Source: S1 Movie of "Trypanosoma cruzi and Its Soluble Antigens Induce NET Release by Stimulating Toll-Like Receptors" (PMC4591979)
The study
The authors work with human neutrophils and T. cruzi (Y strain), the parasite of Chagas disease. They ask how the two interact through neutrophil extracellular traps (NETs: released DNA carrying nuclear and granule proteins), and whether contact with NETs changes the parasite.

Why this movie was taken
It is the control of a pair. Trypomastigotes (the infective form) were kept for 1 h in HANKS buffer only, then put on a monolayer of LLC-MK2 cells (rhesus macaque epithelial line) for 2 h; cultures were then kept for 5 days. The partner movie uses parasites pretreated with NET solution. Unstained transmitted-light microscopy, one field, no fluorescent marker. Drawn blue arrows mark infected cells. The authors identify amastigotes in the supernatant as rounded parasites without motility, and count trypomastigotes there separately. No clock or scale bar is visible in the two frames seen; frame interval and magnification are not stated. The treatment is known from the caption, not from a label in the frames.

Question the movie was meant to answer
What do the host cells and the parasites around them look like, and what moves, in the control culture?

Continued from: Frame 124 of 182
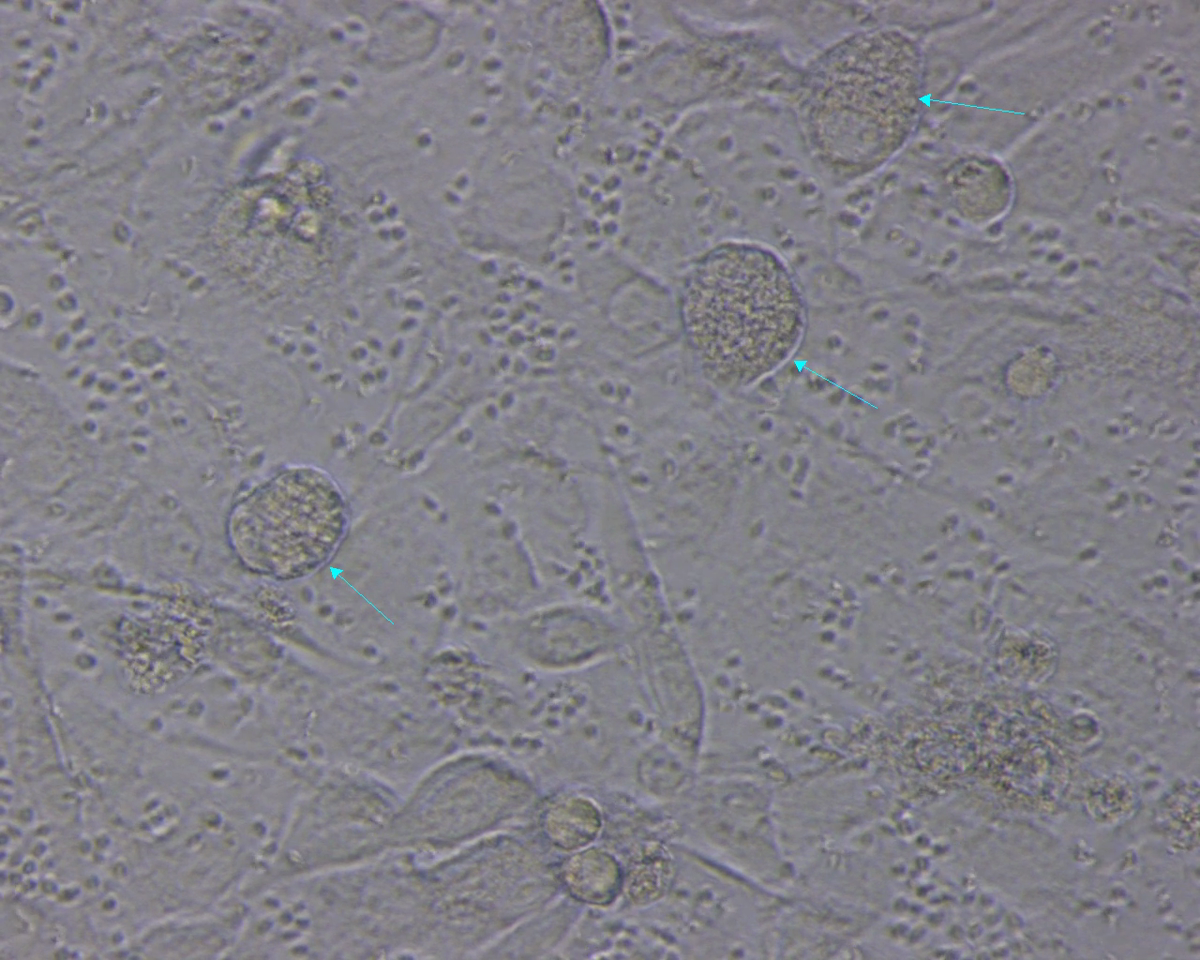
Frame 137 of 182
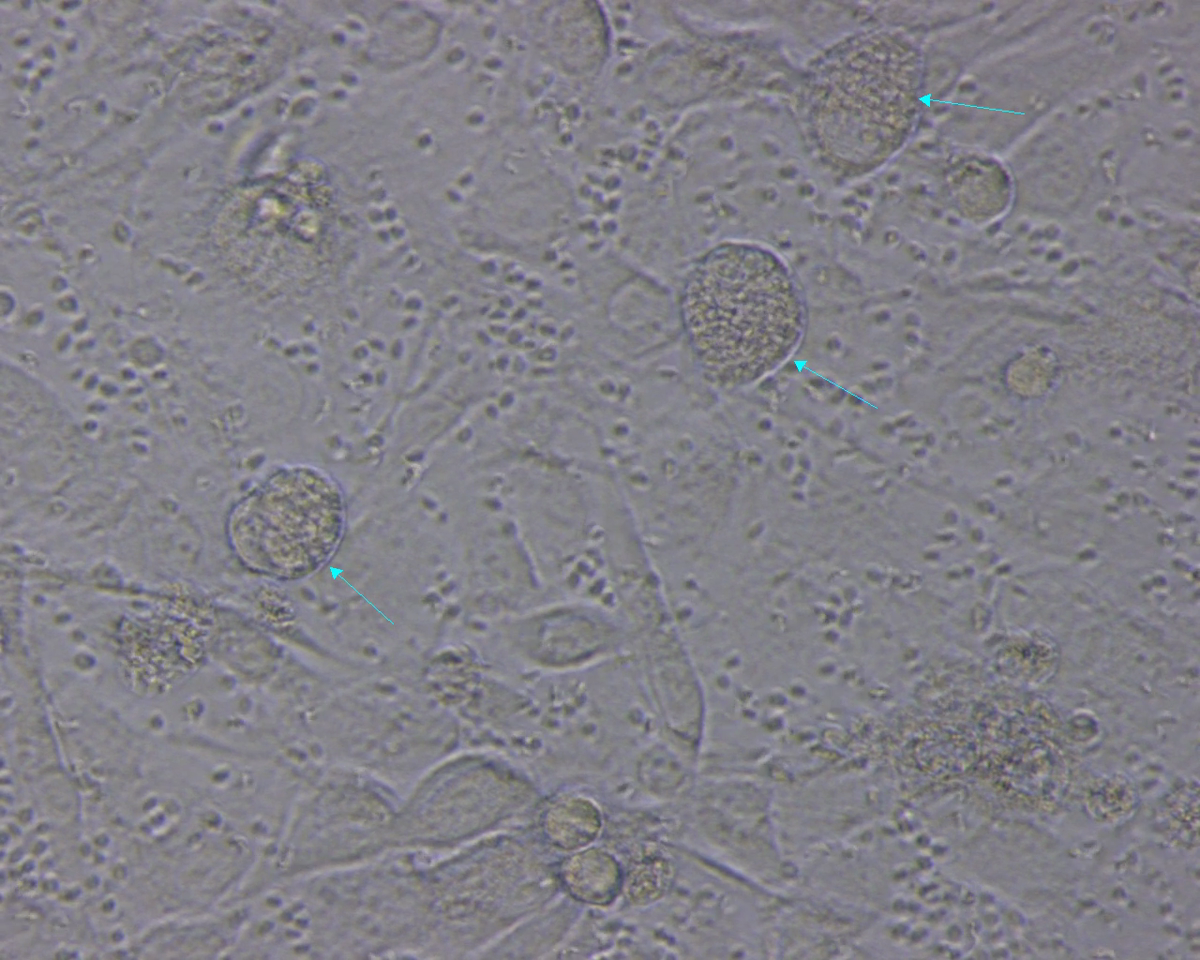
The culture stays in the same phase, with probable parasites still jostling inside hosts that hold their load. The lowest host's smoother area, on the side away from its arrow, keeps both its place and its faint inner spots, as the smooth body in the uppermost host does. In these two cells, then, the churn is confined to part of the cell while a stable compartment is left alone. A nucleus displaced by cytoplasmic parasites is the simplest explanation, since T. cruzi is known to multiply in the cytosol.

The middle host's granules keep changing arrangement without net flow, and its rim stays unbroken. Around it, slender bodies flex at the same sites as before while the oval clusters keep their order, again consistent with trypomastigotes that stay put rather than pass through. No arrowed host ruptures.

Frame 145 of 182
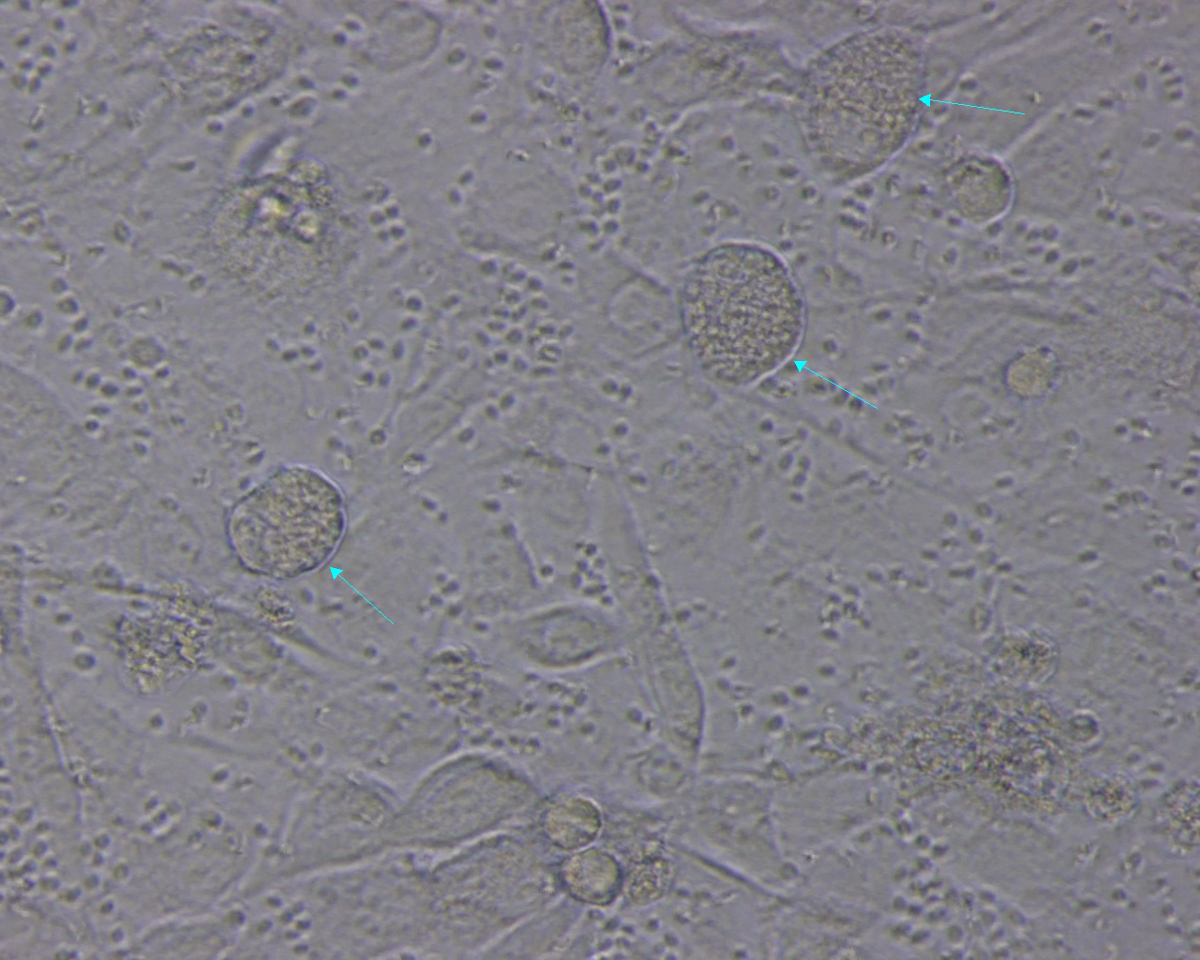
The culture stays in the same phase, with probable parasites jostling inside hosts that still confine them. In the uppermost host, granules shift along the margin of the smooth, rounded body, but the body and its inner spot stay visible from view to view while the cell keeps its outline. The lowest host likewise keeps its smoother side. The moving load therefore stays in the cytoplasm and does not pass over these nucleus-like areas to any visible extent.

The middle host's granules rearrange from view to view without net flow, inside a rim that never opens. Around it, slender bodies still flex at familiar sites: beside the oval under the rim, around the ovals below it, and along the flat-cell edge. Neighbouring ovals keep their order, so these are probably trypomastigotes working among settled parasites. No arrowed host ruptures, and flat neighbours stay spread.

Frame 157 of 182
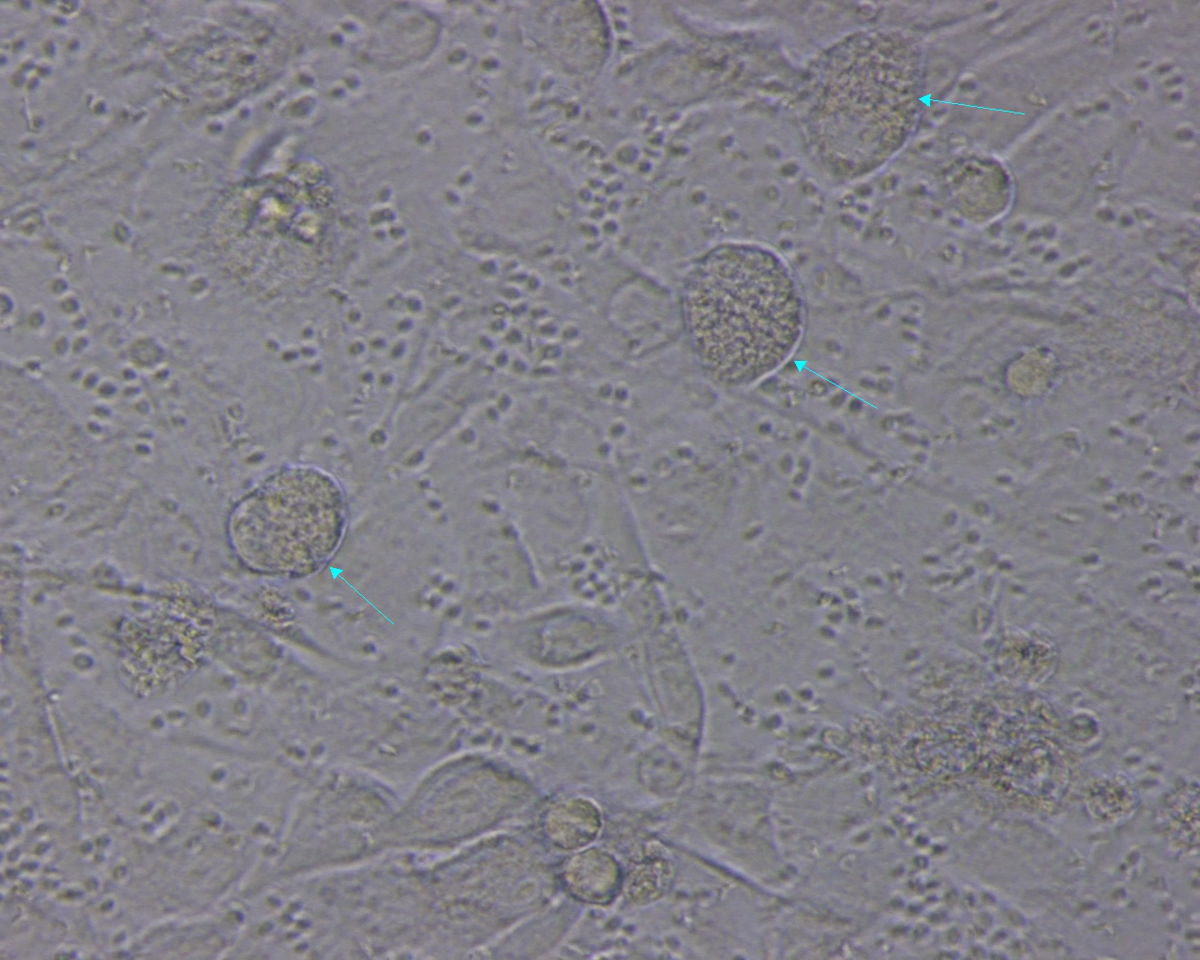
The culture stays in the same phase: parasites probably keep jostling inside hosts that still confine them. The middle host's granules take a new arrangement from view to view, with no net flow, and its smooth rim never opens. Its size and outline also hold, so the churning is not visibly stretching or deflating the cell over this interval. In the last step of the interval the contents of all three hosts jump at once, so a stretch of time was probably skipped there rather than the parasites speeding up.

The lowest host keeps its smoother, nucleus-like side beside the packed granules.

Below the middle host, a small body turns on the spot next to an oval through nearly the whole interval and ends slightly displaced. A pair along the flat-cell edge keeps bending, while the oval clusters nearby hold their order. Such persistence suits parasites held in place above or among the settled ones, and makes drifting debris unlikely.

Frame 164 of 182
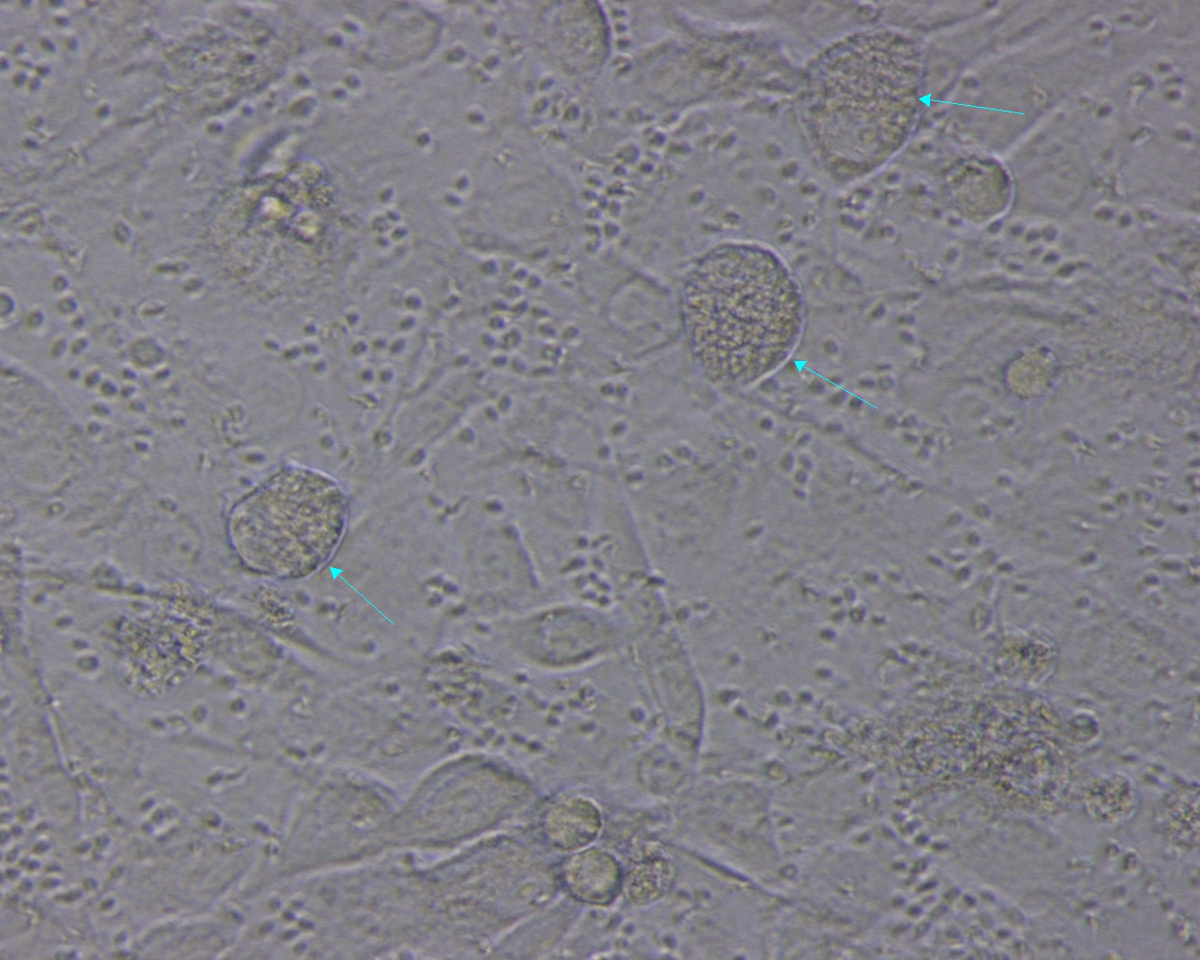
The lowest host changes shape slightly, its upper outline coming to a blunter, more angular peak by the end while the rim stays closed. Parasites pressing from within could do this, as could slow movement of the cell's own cortex. This rim has wavered by a few hundredths of the cell's width before, so it is no sign of collapse. The footage skips time more than once here, which makes all movement look more abrupt than it was.

The uppermost host's smooth, rounded body keeps its place beneath the churning granules, again as a nucleus would, and the middle host's granules rearrange without net flow.

Beside the large ragged patch, pale and dark slender bodies bend and change orientation within a small area while the neighbouring ovals keep their arrangement. They are probably trypomastigotes active at the edge of a burst host. No arrowed host ruptures, so the swimmers' source remains unseen.

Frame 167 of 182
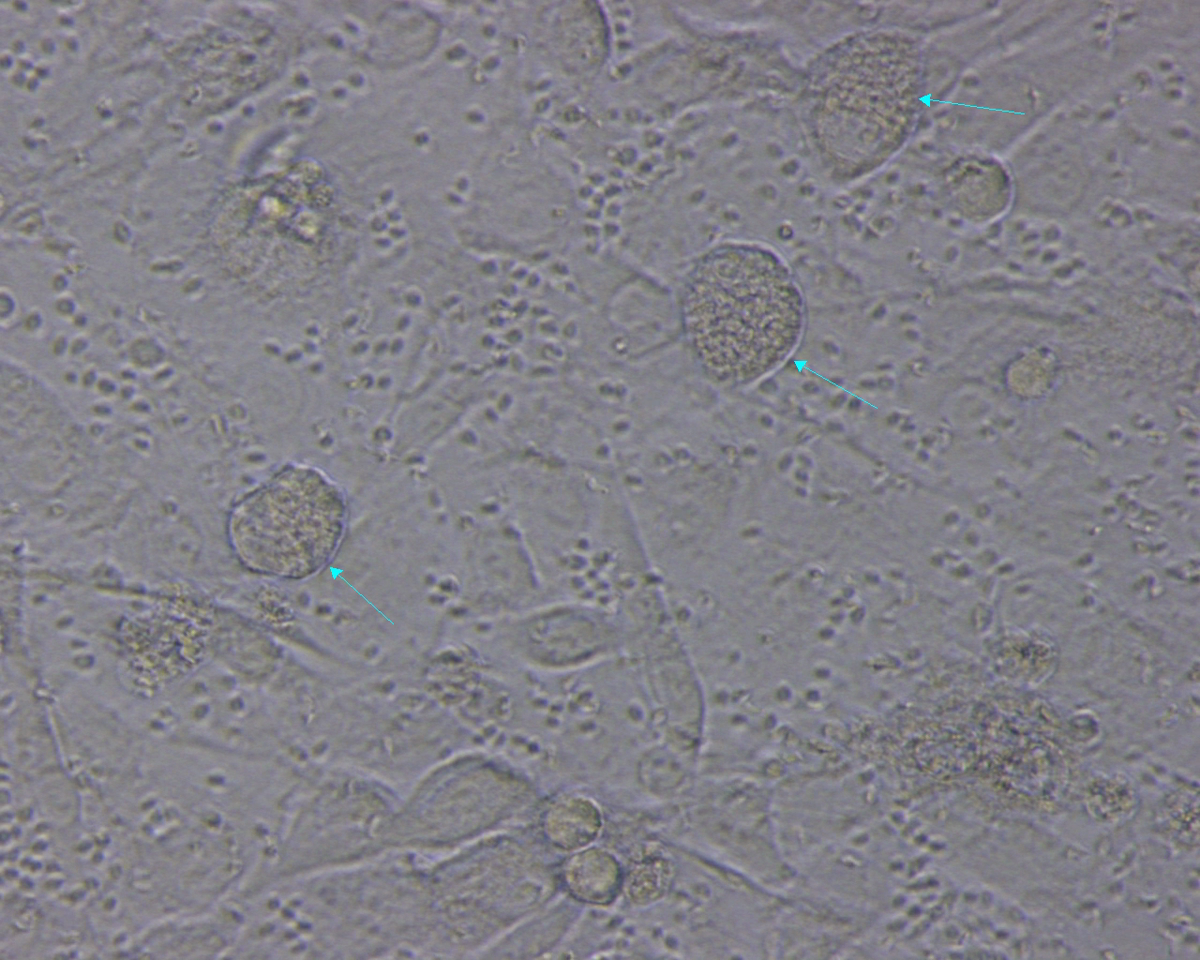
The clearest activity is at the margin of the large ragged patch, where a small group of bodies on the side facing the middle host changes shape and orientation from view to view and ends with a dark, slender form. The patch itself and the oval clusters around it keep their arrangement, so this is local movement rather than the patch breaking up. Their bending suits trypomastigotes working around the remains of a burst host, though loose debris could account for part of it.

Next to the flat cell beside the middle host, a body first looks slender and then small and round with a bright centre, as a bending parasite would when it turns end-on. It stays about half a host's width from the rim, which is unbroken, so nothing suggests escape. The footage skips time twice in this short stretch, so the abrupt change of granule pattern in all three hosts is not a burst of activity. The uppermost host's nucleus-like body is unchanged. No arrowed host ruptures.

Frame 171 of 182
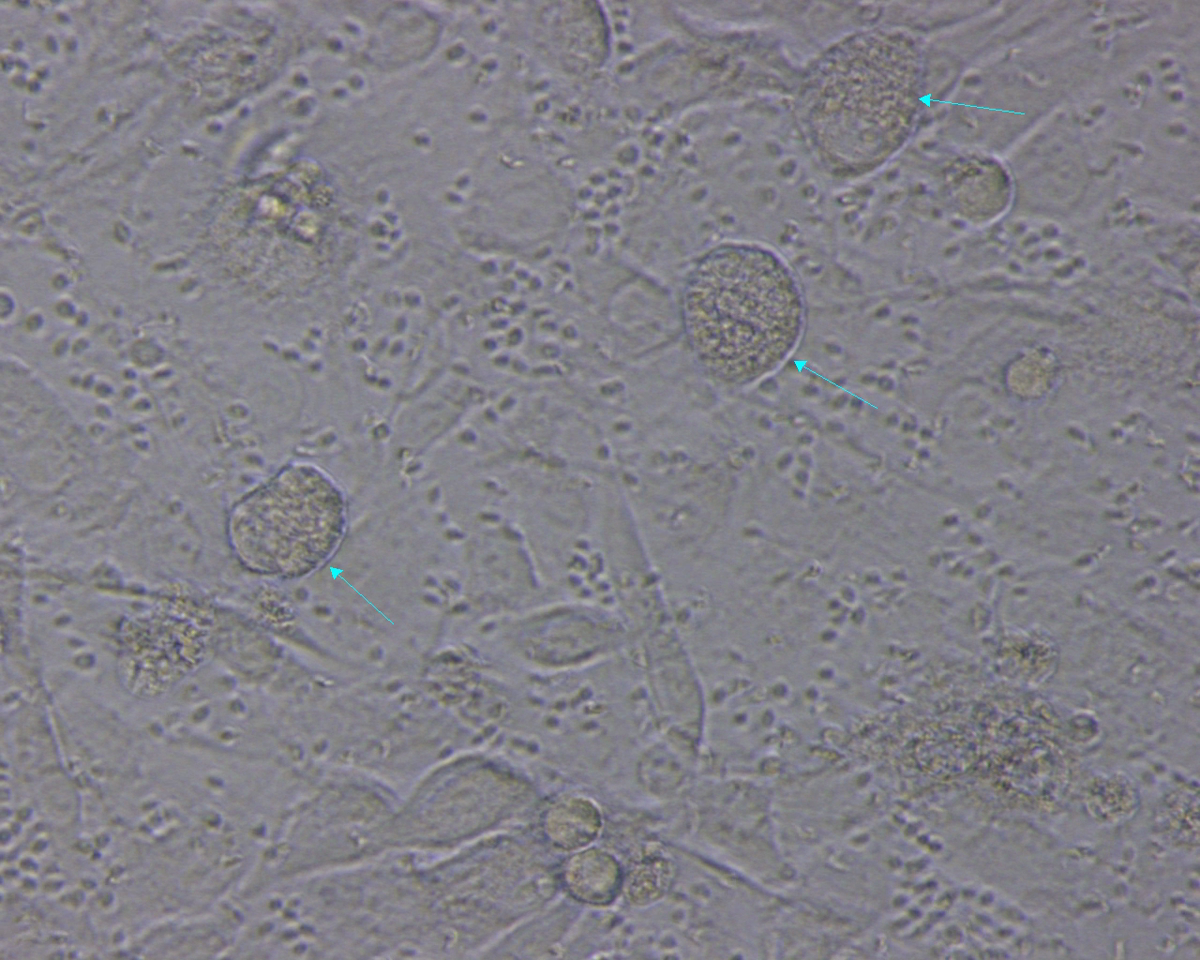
The culture stays in the same phase, with trypomastigote-like parasites beating among settled ones while the hosts hold their load. In the open area beside the spindle-shaped neighbour, a small pale body turns and flickers in place in every view, and closer to that neighbour slender bodies bend around a few ovals that barely move. Another pale body at the spindle cell's tip also changes form without leaving. All three behave like parasites held at a spot rather than swimmers crossing the focal plane, though the pale ones could in part be jiggling debris.

The lowest host's upper side, facing away from its arrow, looks flatter by the end, extending the slight angularity noted earlier. Packed parasites shifting inside could reshape a soft cell this way, but the change is small and the rim stays closed. Skipped time in this stretch hides how fast it happened. The middle host's granules keep rearranging without net flow, and no arrowed host ruptures.

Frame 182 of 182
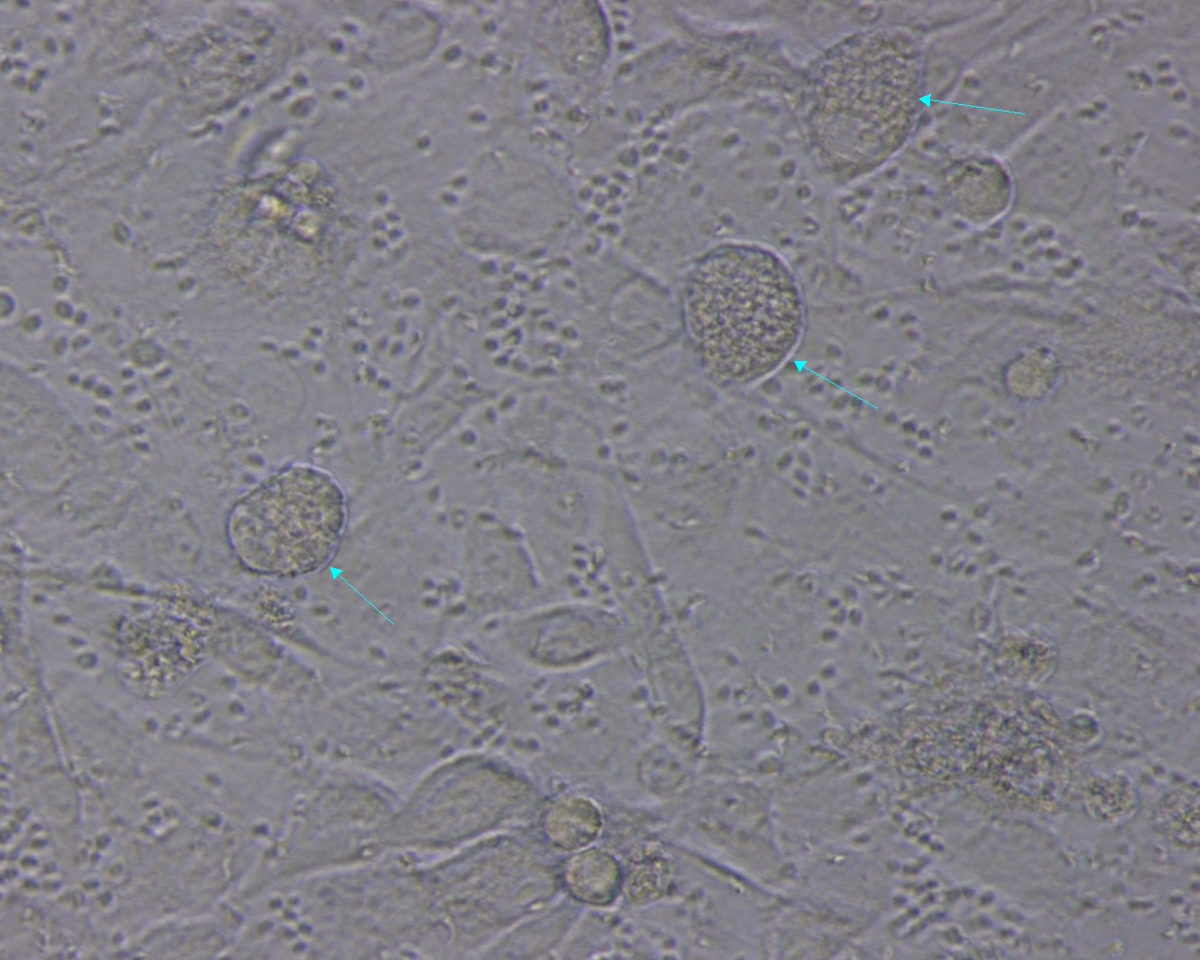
The lowest host's peak becomes a little rounder, but its upper flank stays straight to slightly drawn in, with the rim closed. Its small deformation has therefore not fully reversed by the end, nor has it gone on to collapse. Mobile parasites pressing on a soft cell surface could cause such wavering, although the cell's own cortex or slow fluid movement might too.

The middle host's granules keep rearranging without net flow inside an unbroken rim, and the smooth, nucleus-like areas of the uppermost and lowest hosts are still where they began. Near the spindle cell's tip, a small pale body changes form while keeping its place, and beside that cell slender bodies bend around the same ovals, so tethered, wriggling parasites fit better than free swimmers.

The movie ends with all three arrowed hosts intact. In this control, movement is therefore seen inside loaded hosts and in dozens of probable trypomastigotes among many settled bodies, but never as release from a host.

